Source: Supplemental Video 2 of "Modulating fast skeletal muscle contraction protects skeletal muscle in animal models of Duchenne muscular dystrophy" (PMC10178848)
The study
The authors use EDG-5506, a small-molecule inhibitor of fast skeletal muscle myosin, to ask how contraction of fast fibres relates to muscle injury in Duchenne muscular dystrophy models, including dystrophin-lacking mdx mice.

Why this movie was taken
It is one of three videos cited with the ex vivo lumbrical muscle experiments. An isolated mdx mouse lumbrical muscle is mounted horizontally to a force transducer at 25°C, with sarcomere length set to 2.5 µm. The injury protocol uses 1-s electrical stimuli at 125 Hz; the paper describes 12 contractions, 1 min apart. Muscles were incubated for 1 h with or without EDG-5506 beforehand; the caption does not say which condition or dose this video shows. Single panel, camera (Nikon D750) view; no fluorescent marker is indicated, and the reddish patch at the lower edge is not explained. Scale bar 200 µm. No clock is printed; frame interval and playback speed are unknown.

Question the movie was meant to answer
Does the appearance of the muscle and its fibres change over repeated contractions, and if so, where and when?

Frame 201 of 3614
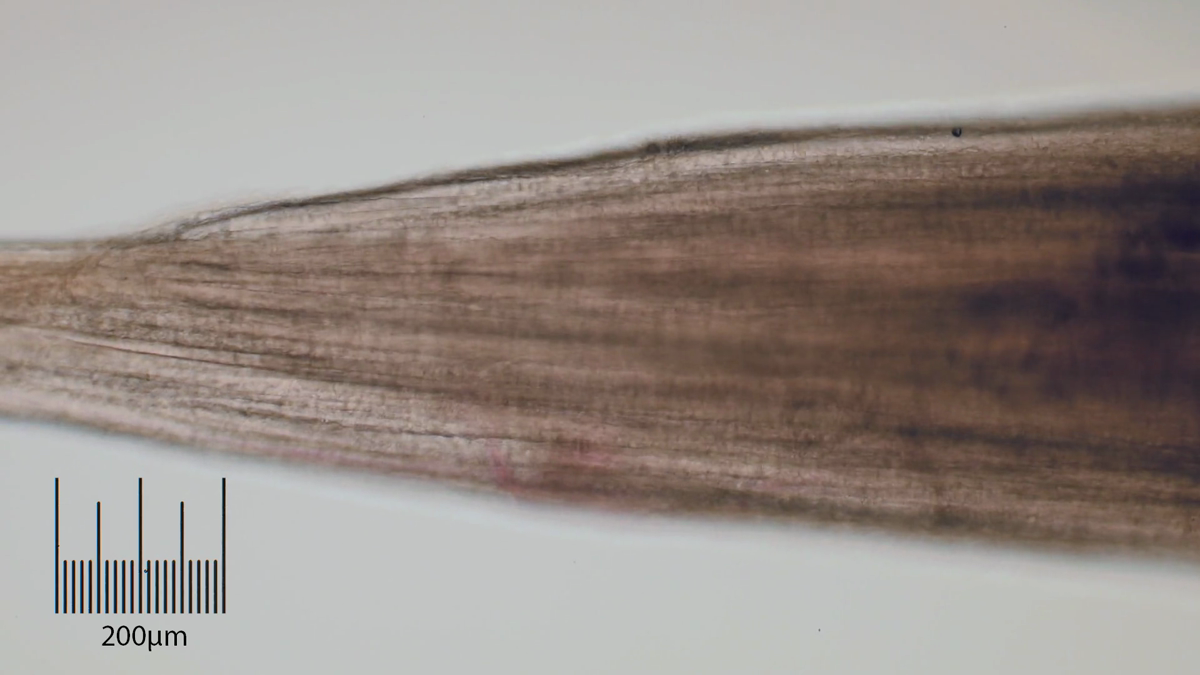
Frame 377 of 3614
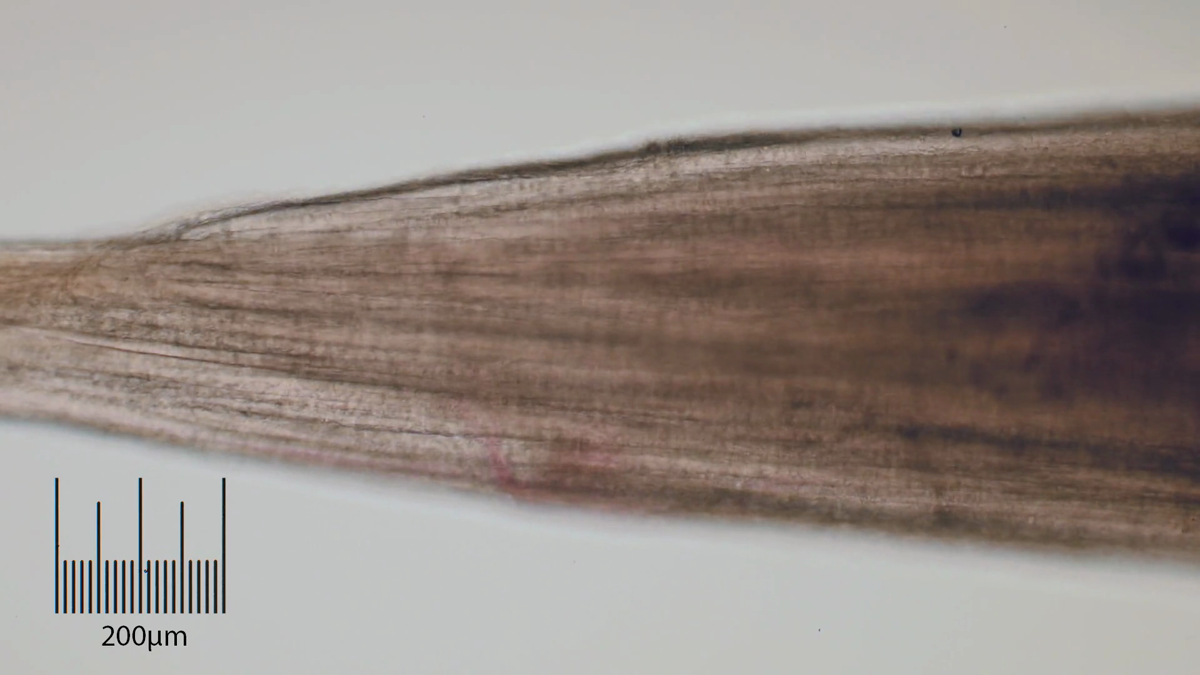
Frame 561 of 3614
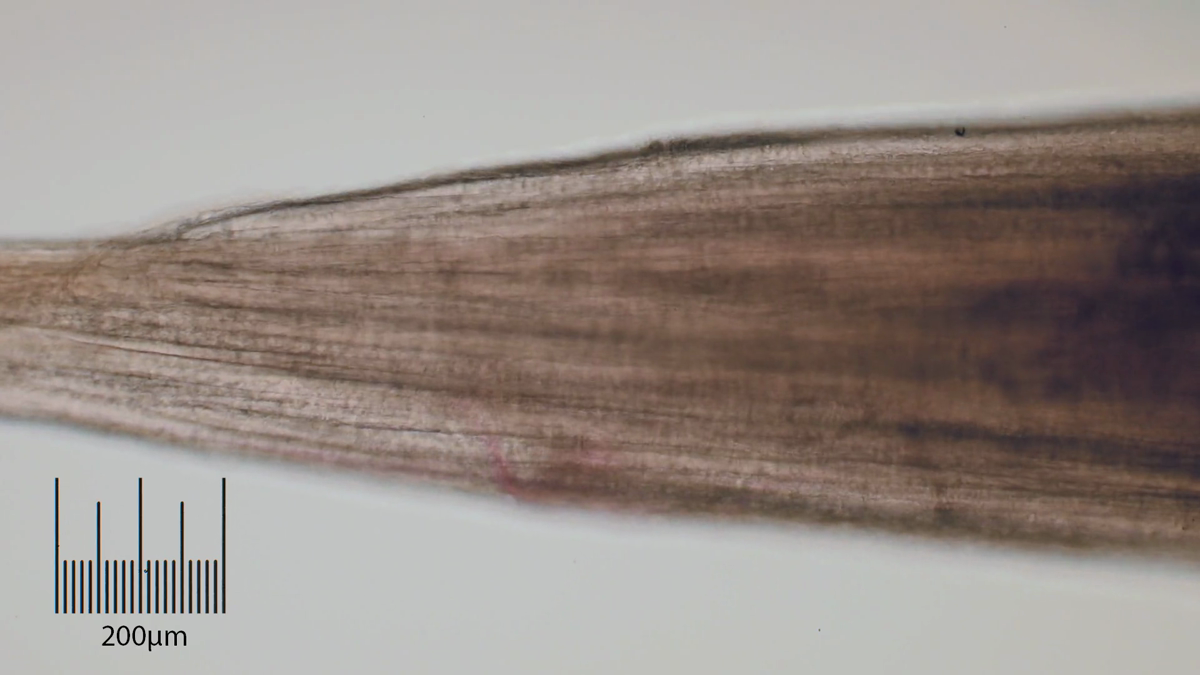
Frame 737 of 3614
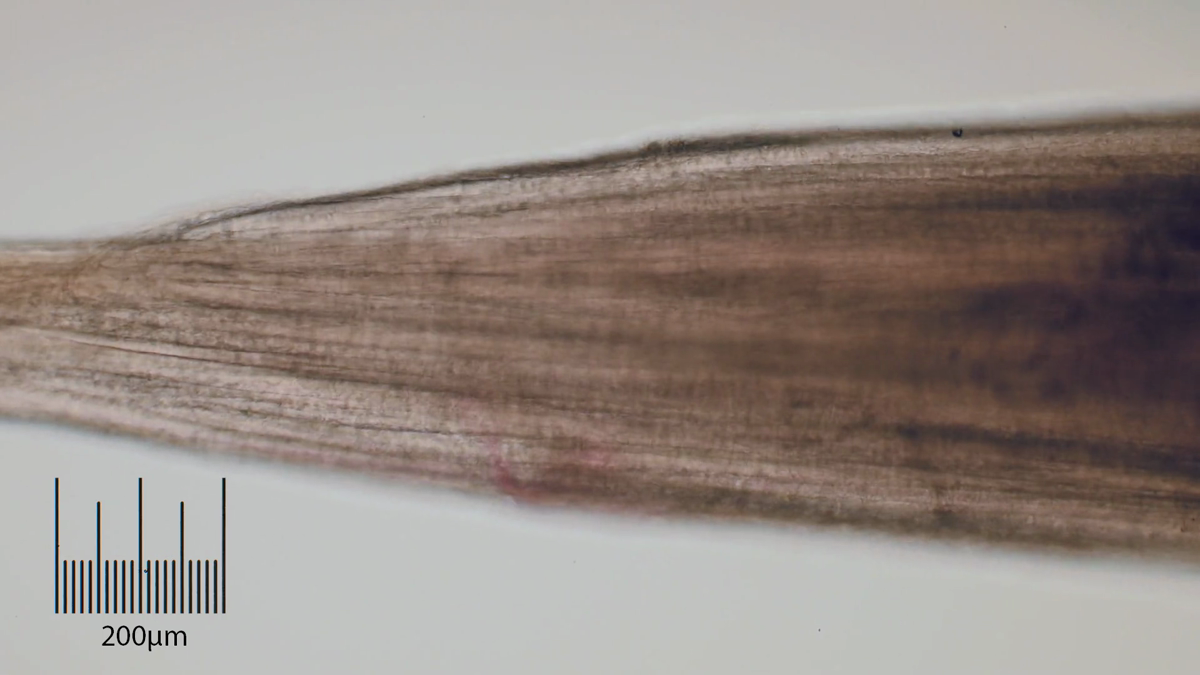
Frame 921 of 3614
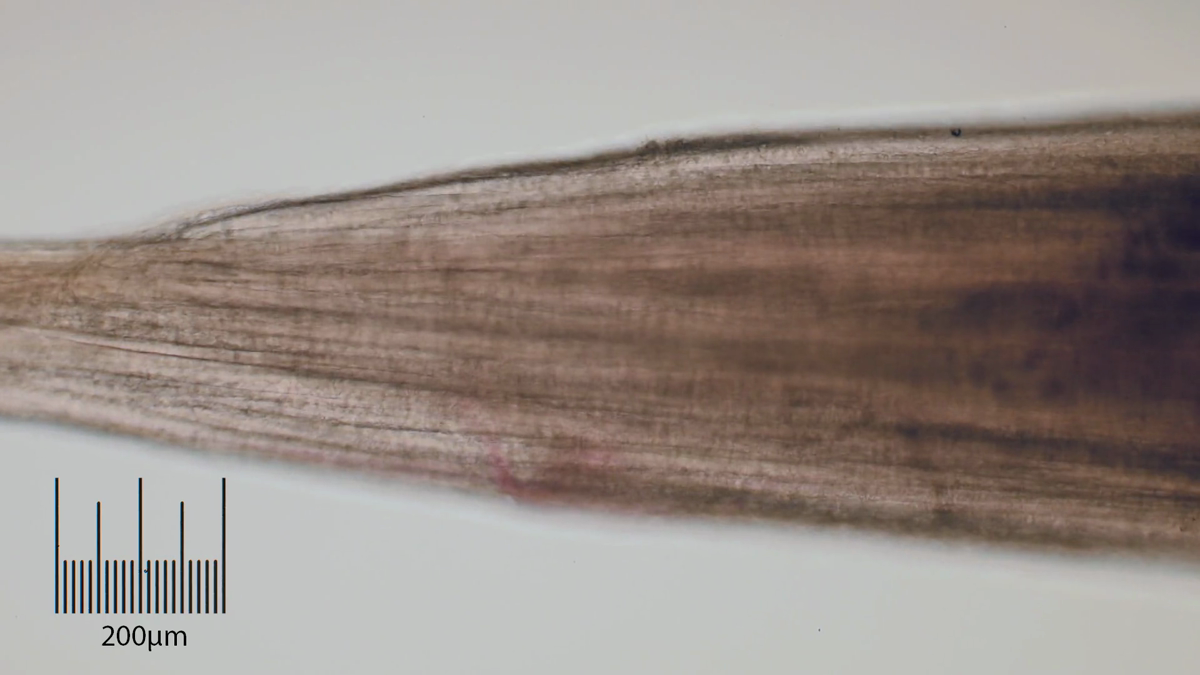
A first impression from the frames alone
The 'new' dense spot of the fifteenth contraction seems to form at a site that had already darkened and faded before. Seen: in the resting close-ups, a faint spot lies at nearly the same place in the tissue at frames 1341 and 1547. It is dense at 2475-2521, weaker at 2578-2681, then large and dark at 2784, 2881 and through to 3505. Its tendon-side neighbour is already visible at 201, 377 and 413, earlier than the notes place the spots. This weakens the reading of a wholly new knot at about frame 2703. Inference: one weak stretch of a deep dystrophin-lacking fibre may over-shorten and yield repeatedly, then fail to let go; a fixed structure moving through focus could also give a recurring site. A two-stage course, reversible and then locked, would be biologically interesting because most visible hypercontraction is treated as irreversible.

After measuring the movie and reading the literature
A deep muscle site darkens, fades, then stays
In one dystrophic muscle, a deep stretch moved during four of nineteen rests, and from the fifteenth contraction a dense spot stayed at a place that had shown only faint marks before; why it does so is untested.

The deciding tests cannot be run: no focus sweep, optical section, calcium or membrane signal exists for this muscle, and I did not follow single sites in video 1. What follows concerns one stretch of one muscle.

The question was whether the dense spot linked with the fifteenth contraction lies where the tissue had darkened and faded before. As to place, largely yes, but two spots were merged. The spot with the reader's time course (B) is faint after c1-c10, falls to background after c11, grows during the rest after c13, weakens after c14, and stays strong in 5 of 5 rests after c15. Its last rise, at 2682-2696, precedes the fifteenth stimulus at 2703, and neighbours C and D fall at that moment. The spot truly new with contraction 15 (E) lies about 165 um farther into the belly: absent by blob contrast in 14 of 14 earlier rests, present in 5 of 5 later ones. Weak profile minima at its place in 4 of 19 earlier frames suggest that the site was not wholly blank.

Deep texture also slides belly-ward in 4 of 19 rests, after c10, c11, c13 and c14, by 6-15 pixels in the wide window. Only c13 is clearly confined to this row; c14 is weak, neighbours move in c10-c11, c12 shows none, and c15 goes 7 pixels the other way. At 2689 and 3228 a row of spots switches without stimulation. The rest of the field also changes then, if less: field median 5.6-5.8 noise units, surface 4-5 times its median. A small jolt or settling therefore accompanies both switches, though it does not readily explain spots changing in opposite directions.

The same detector flags 85 of 350 rest frames in clot-filled video 1, 3 of 342 here and 0 of 360 in clean video 3. Such motion thus goes with visible fibre failure in these three muscles. Which dose each received is inferred.

I favour one failing deep fibre, or a small group, with recoverable displacement before a lasting knot (0.55). Residual active shortening and the identity of E as a clot are inferred. For B, changing visibility of a standing feature (0.45) and local shortening (0.35) remain open.

The source reports clots, calcium and tension by group (Fig 3; text); the S3 legend was read but its plots were not viewed. I found no single-site history. Fibre clotting is known, and an unread 2008 paper on failing dystrophic fibres may show this course. What remains new is a modest single case.

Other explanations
1. Focus, depth or whole-muscle settling. For: field median change is raised at 2689 and 3228 (5.6, 5.8), surface change rises 4-5 x, the 0.25-0.4 px shift at 3228 equals that of the wide settling at 2759-2773, and each contraction is followed by slow sharpness drift. Against: difference maps at 2689 and 3228 show a row of discrete spots which the 2759-2773 map lacks, and B rises while C and D fall. As sole cause of the spot changes: about 0.2. A jolt accompanying a fibre slip is not excluded.
2. B itself shortens reversibly and then locks (the reader's view). For: fixed place, graded contrast, a rise during rest, loss to background after c11. Against: reciprocal change in C and D; the last rise precedes the stimulus. About 0.35.
3. E is a fixed structure uncovered when overlying tissue moves. For: faint minima at the same x in 4 of 19 earlier frames. Against: absent by blob contrast in 14 of 14 earlier rests, present in 5 of 5 later. About 0.25.
4. A knot carried in. A band at 1091-1098 in the rest after c14 is gone by 2696, when 1117 is faint. About 0.15.
The probabilities concern different spots and overlap.

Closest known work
PMC10178848 (source; passages and Fig 3 opened), the nearest known: clots, calcium and resting tension as group results. Same: dystrophin-lacking lumbrical fibres clot under repeated tetani. Left as new: only the course at one deep stretch of one muscle, with faint earlier marks and movement at rest before a lasting spot.
PMC9856740 (passages opened): review; strength loss can accompany transient, reversible changes in excitability, membrane and calcium; visible reversible segment shortening not found in the passages read. It cites Claflin and Brooks 2008 (AJP Cell 294:C651) on direct observation of failing fibres in dystrophic muscle, probably the source's reference 31. That paper was not found in the search and not read; it may already contain this course.
PMC10197332 (search hit only, not opened): isolated mdx fibres, polymer rescue.

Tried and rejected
Frames before 197 were excluded: registration fails across the first contraction. I first thought B moved to x 917 after c11; kymographs show two standing features. The 2759-2773 jump was rejected as local. Row-wise rest change did not single out the row: in c10 the surface band changed more (0.039 against 0.033), and in c11 rows differed little. Withdrawn from my first version: that sliding values are lower bounds (correlation 0.76-0.93 allows error either way), that switches are confined to the row, that B never vanishes. The video 1 detector mistook two rest events for contractions (21 found), and its 85 hits are frames. A check gave no output; rerun as 30 and 33. Main-movie frames are every seventh, so onset within a contraction cannot be timed.

